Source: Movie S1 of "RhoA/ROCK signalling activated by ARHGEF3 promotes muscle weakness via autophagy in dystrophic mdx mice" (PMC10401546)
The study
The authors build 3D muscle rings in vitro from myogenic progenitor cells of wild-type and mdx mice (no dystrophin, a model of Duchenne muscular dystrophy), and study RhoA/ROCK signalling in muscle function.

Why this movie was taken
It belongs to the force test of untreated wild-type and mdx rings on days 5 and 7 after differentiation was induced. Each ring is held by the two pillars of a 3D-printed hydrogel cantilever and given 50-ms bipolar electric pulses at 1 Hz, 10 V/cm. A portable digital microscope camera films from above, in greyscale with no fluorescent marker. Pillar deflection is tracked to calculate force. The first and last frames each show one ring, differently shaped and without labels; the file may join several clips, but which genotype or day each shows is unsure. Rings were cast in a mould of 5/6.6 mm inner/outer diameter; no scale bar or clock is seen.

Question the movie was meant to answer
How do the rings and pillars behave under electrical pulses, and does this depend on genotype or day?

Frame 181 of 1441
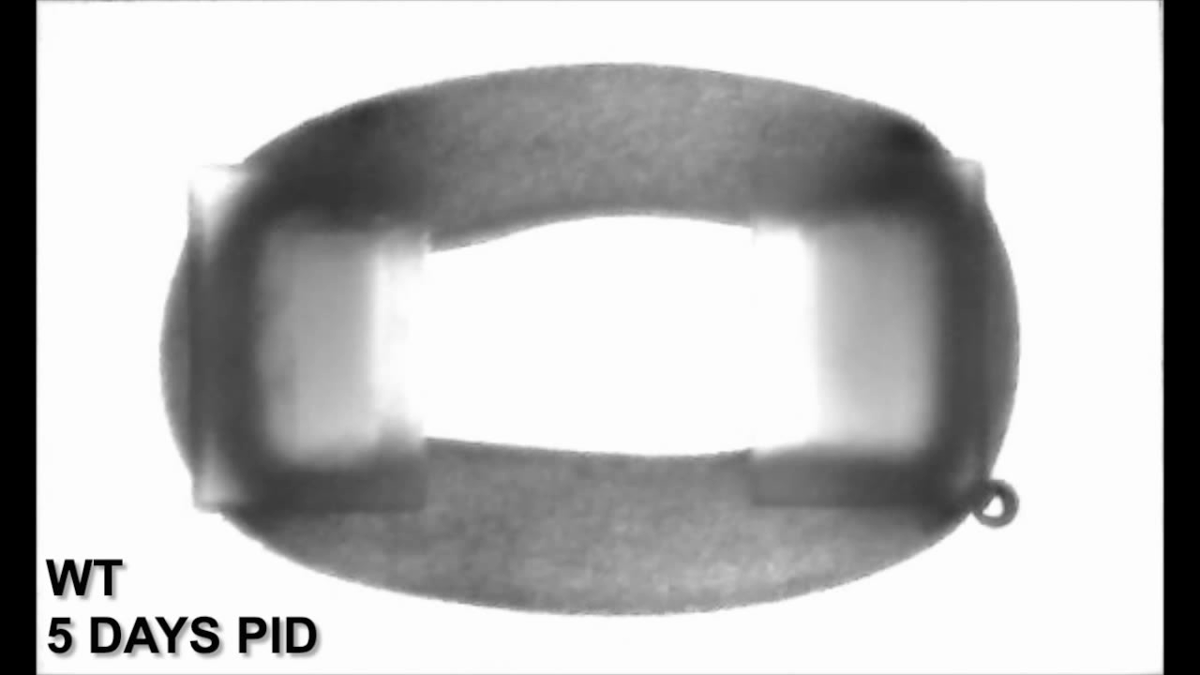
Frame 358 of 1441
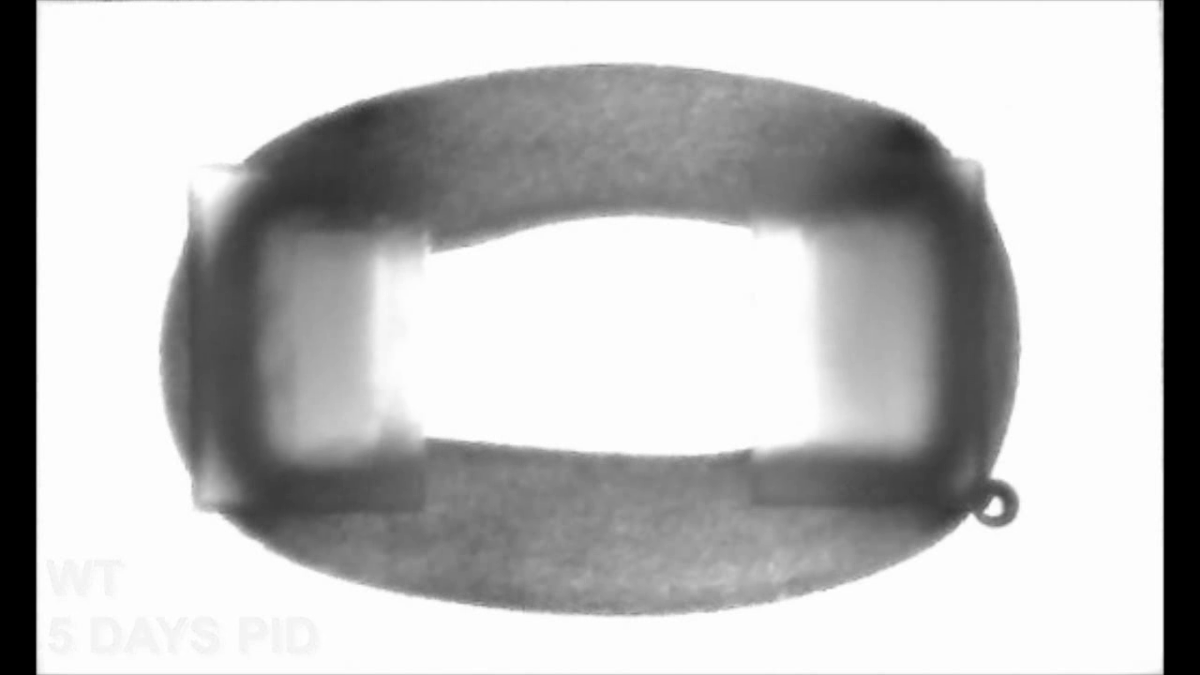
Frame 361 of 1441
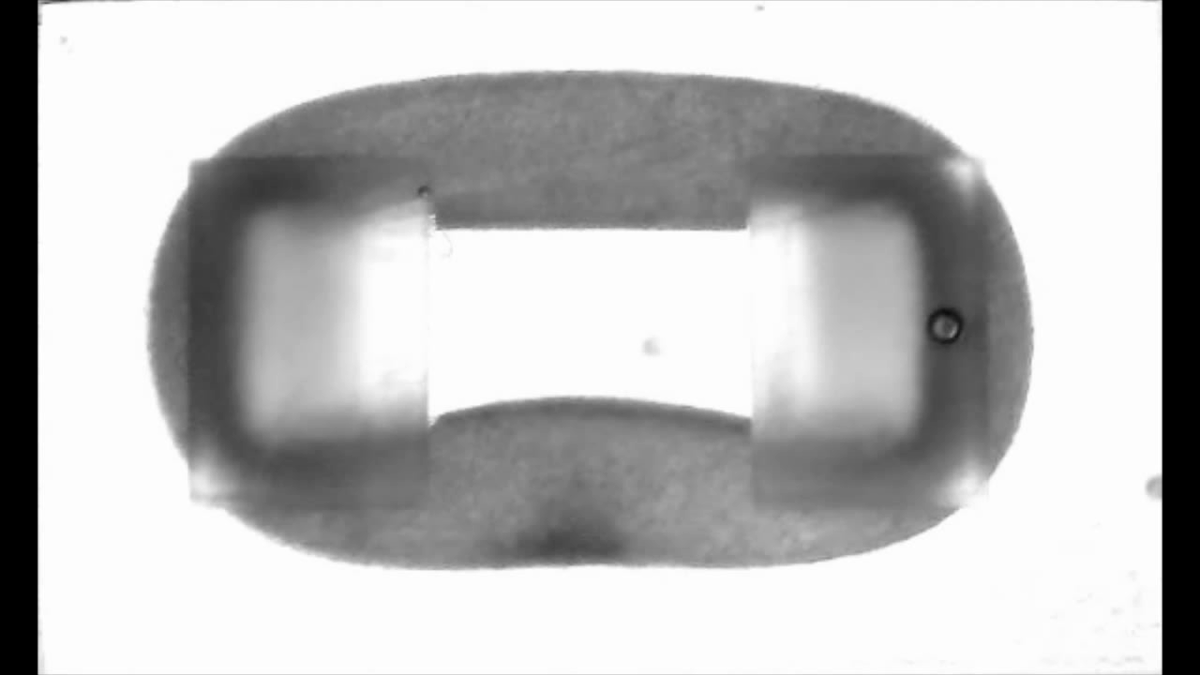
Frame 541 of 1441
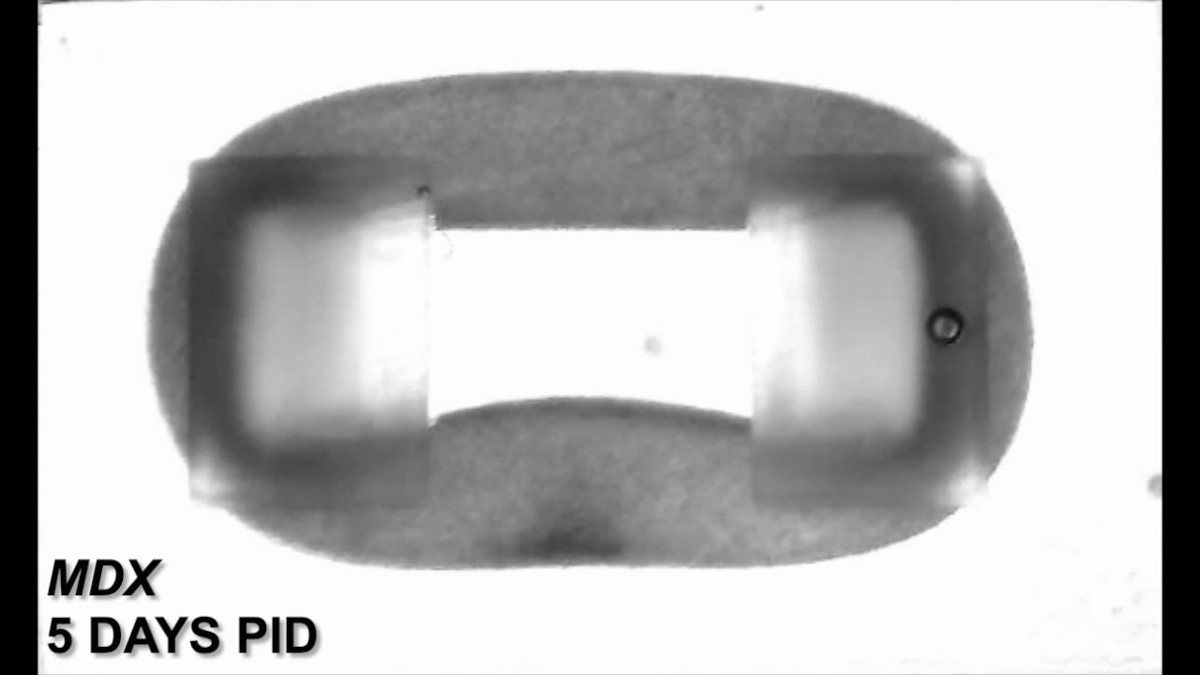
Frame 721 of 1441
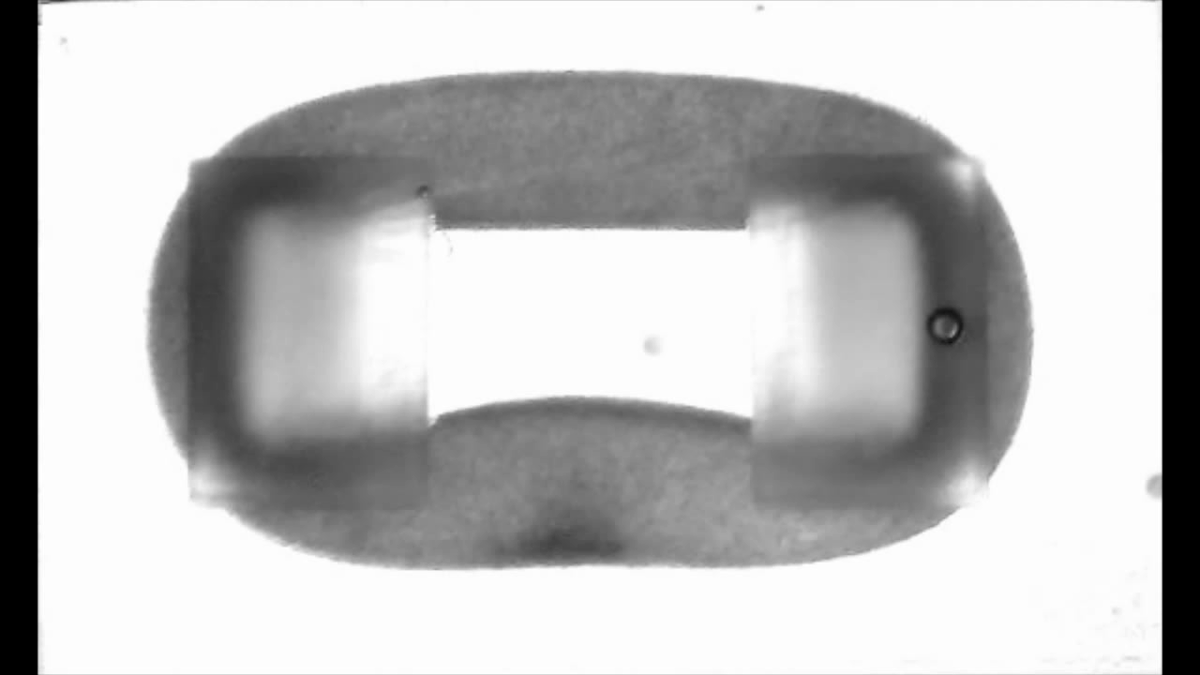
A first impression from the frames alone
Mdx twitch shrinks between day 5 and day 7 while the wild-type twitch grows. The measured gap change is about 2.4% then 3.4% in wild-type, and 0.9% then 0.3% in mdx. A simple delay in maturation predicts a small but growing twitch, whereas the mdx movement falls to about 40% of its earlier size. If the two mdx clips show one ring, it has lost working sarcomeres, myotubes, calcium release or force transmission after gaining them. Dystrophin loss weakens the link between cortical actin and laminin, so damage from the tissue's own contractions is possible, but no damage is seen. One ring per condition, and possible remounting, leave cause and reproducibility open.

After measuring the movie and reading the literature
Dystrophic muscle rings weaken as healthy rings strengthen
Between days 5 and 7, lab-grown muscle from dystrophic mice twitched less while healthy muscle twitched more, in one filmed ring per condition; the source paper already plots and states this with six points per group.

Muscle lacking dystrophin weakens with time in patients. The question was whether this movie shows weakening in cultured mdx rings, and whether that is news.

What could not be tested comes first. The movie has one ring per genotype and day, no record that a ring was filmed twice, and no marker of damage. Loss within one ring, and its cause, are therefore inference.

What is seen is firm. Over 37 beats in 4 clips, the pillars move together by a mean of 7.72 px in wild-type day 5, 2.71 in mdx day 5, 10.35 in wild-type day 7 and 1.07 in mdx day 7, with no overlap between clips. Against the measured gap this is 2.40, 0.84, 3.31 and 0.34%, as the first reader wrote. Other tracking regions agree. Injected shifts of known size are recovered, and scoring between pulses finds no twitch. The small mdx day-7 twitch follows the 1-Hz pulses. Scale differs by only 2-3% between days.

The interpretation is partly supported. Pure delay predicts growth, yet the mdx twitch falls. But the clip pair falls by 61%, against about 37% for the paper's group means, and 2 of 6 mdx day-7 points lie within the day-5 range. The clips exaggerate the typical change, perhaps by choice of ring or remounting; the dark limb sits on opposite sides on the two days. Movie S2 also shows a larger difference (2.6-fold) than the paper's average for its ROCK inhibitor (about +29% plotted). No clear decline occurs within a clip, which says nothing about damage over days.

The paper already reports the finding. Its text says wild-type force rises, while mdx force is nearly half on day 5 and becomes even lower over two days, citing Figure 1B and this movie. Figure 1B shows six points per group, with a significant mdx fall and wild-type rise. ROCK inhibition raises day-5 mdx force without changing myosin heavy chain, and ROCK is linked to autophagy in mice, but the cause of the day-5-to-7 fall itself is not tested. Movie S2 has no day pair.

The nearest other paper is human engineered muscle with DMD knocked down, which has almost no force from day 3 while controls gain; CAPN3 knock-down gains and then loses force. Human DMD organoids instead catch up by day 13, so results differ between models.

Verdict: confirmed in 1 of 1 clip pair per genotype, backed by the paper's six points per group, and nothing new in the observation.

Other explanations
1. Delayed maturation only. Against: predicts a growing twitch; the clip pair and the mean of 6 points both fall. MHC rises through day 5 in 2D mdx cultures; day 7 is not shown. About 0.05 as sole cause.
2. Different rings, remounting or clip choice enlarge the movie effect. For: the clip pair falls 61%, the group mean only about 37%; the dark limb is at the bottom on day 5 and the top on day 7; Movie S2 likewise shows a 2.6-fold ROCK-inhibitor difference where the paper plots about +29% and states +25%. Explains part of the size, not the sign of the group result. About 0.6 as contributor.
3. Zoom, drift or tracking noise. Against: scale differs by only 2-3%, injected shifts are recovered, no twitch between pulses, 1-Hz locking. Less than 0.02.
4. Contraction-induced damage. For: DMD iPSC myotubes show Ca-dependent apoptosis under pulsing. Against: no clear drop over about 10 beats, which does not test damage over days. Untested in these rings; about 0.3 as contributor.

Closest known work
PMC10401546 (source, opened): the identical finding, plotted and tested; nothing is left as new in the observation.
PMC10882755 (opened): human 3D engineered muscle. DMD knock-down has near-zero force from day 3 with disrupted fibres while controls rise to day 9; CAPN3 knock-down starts normal and falls to none by day 9, the closest gain-then-loss shape. Differs: human, knock-down, another gene for the decline.
PMC12109395 (opened): human DMD 3D muscle is weaker at day 7, but all lines gain force and differences vanish by day 13. Opposite trend.
PMC8534131 (opened): DMD iPSC myotubes, Ca-dependent apoptosis under pulsing; a possible mechanism, in 2D, not this time course.

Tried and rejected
Zoom (2-3% only); tracker error (injected shifts and between-pulse null; spectrum); region choice and one-pillar motion; run-down in the recording (no clear trend). Matching day-5 and day-7 rings by rotation or flipping was inconclusive. A slower WT day-7 relaxation is too weak to claim from one ring per day at every third frame.

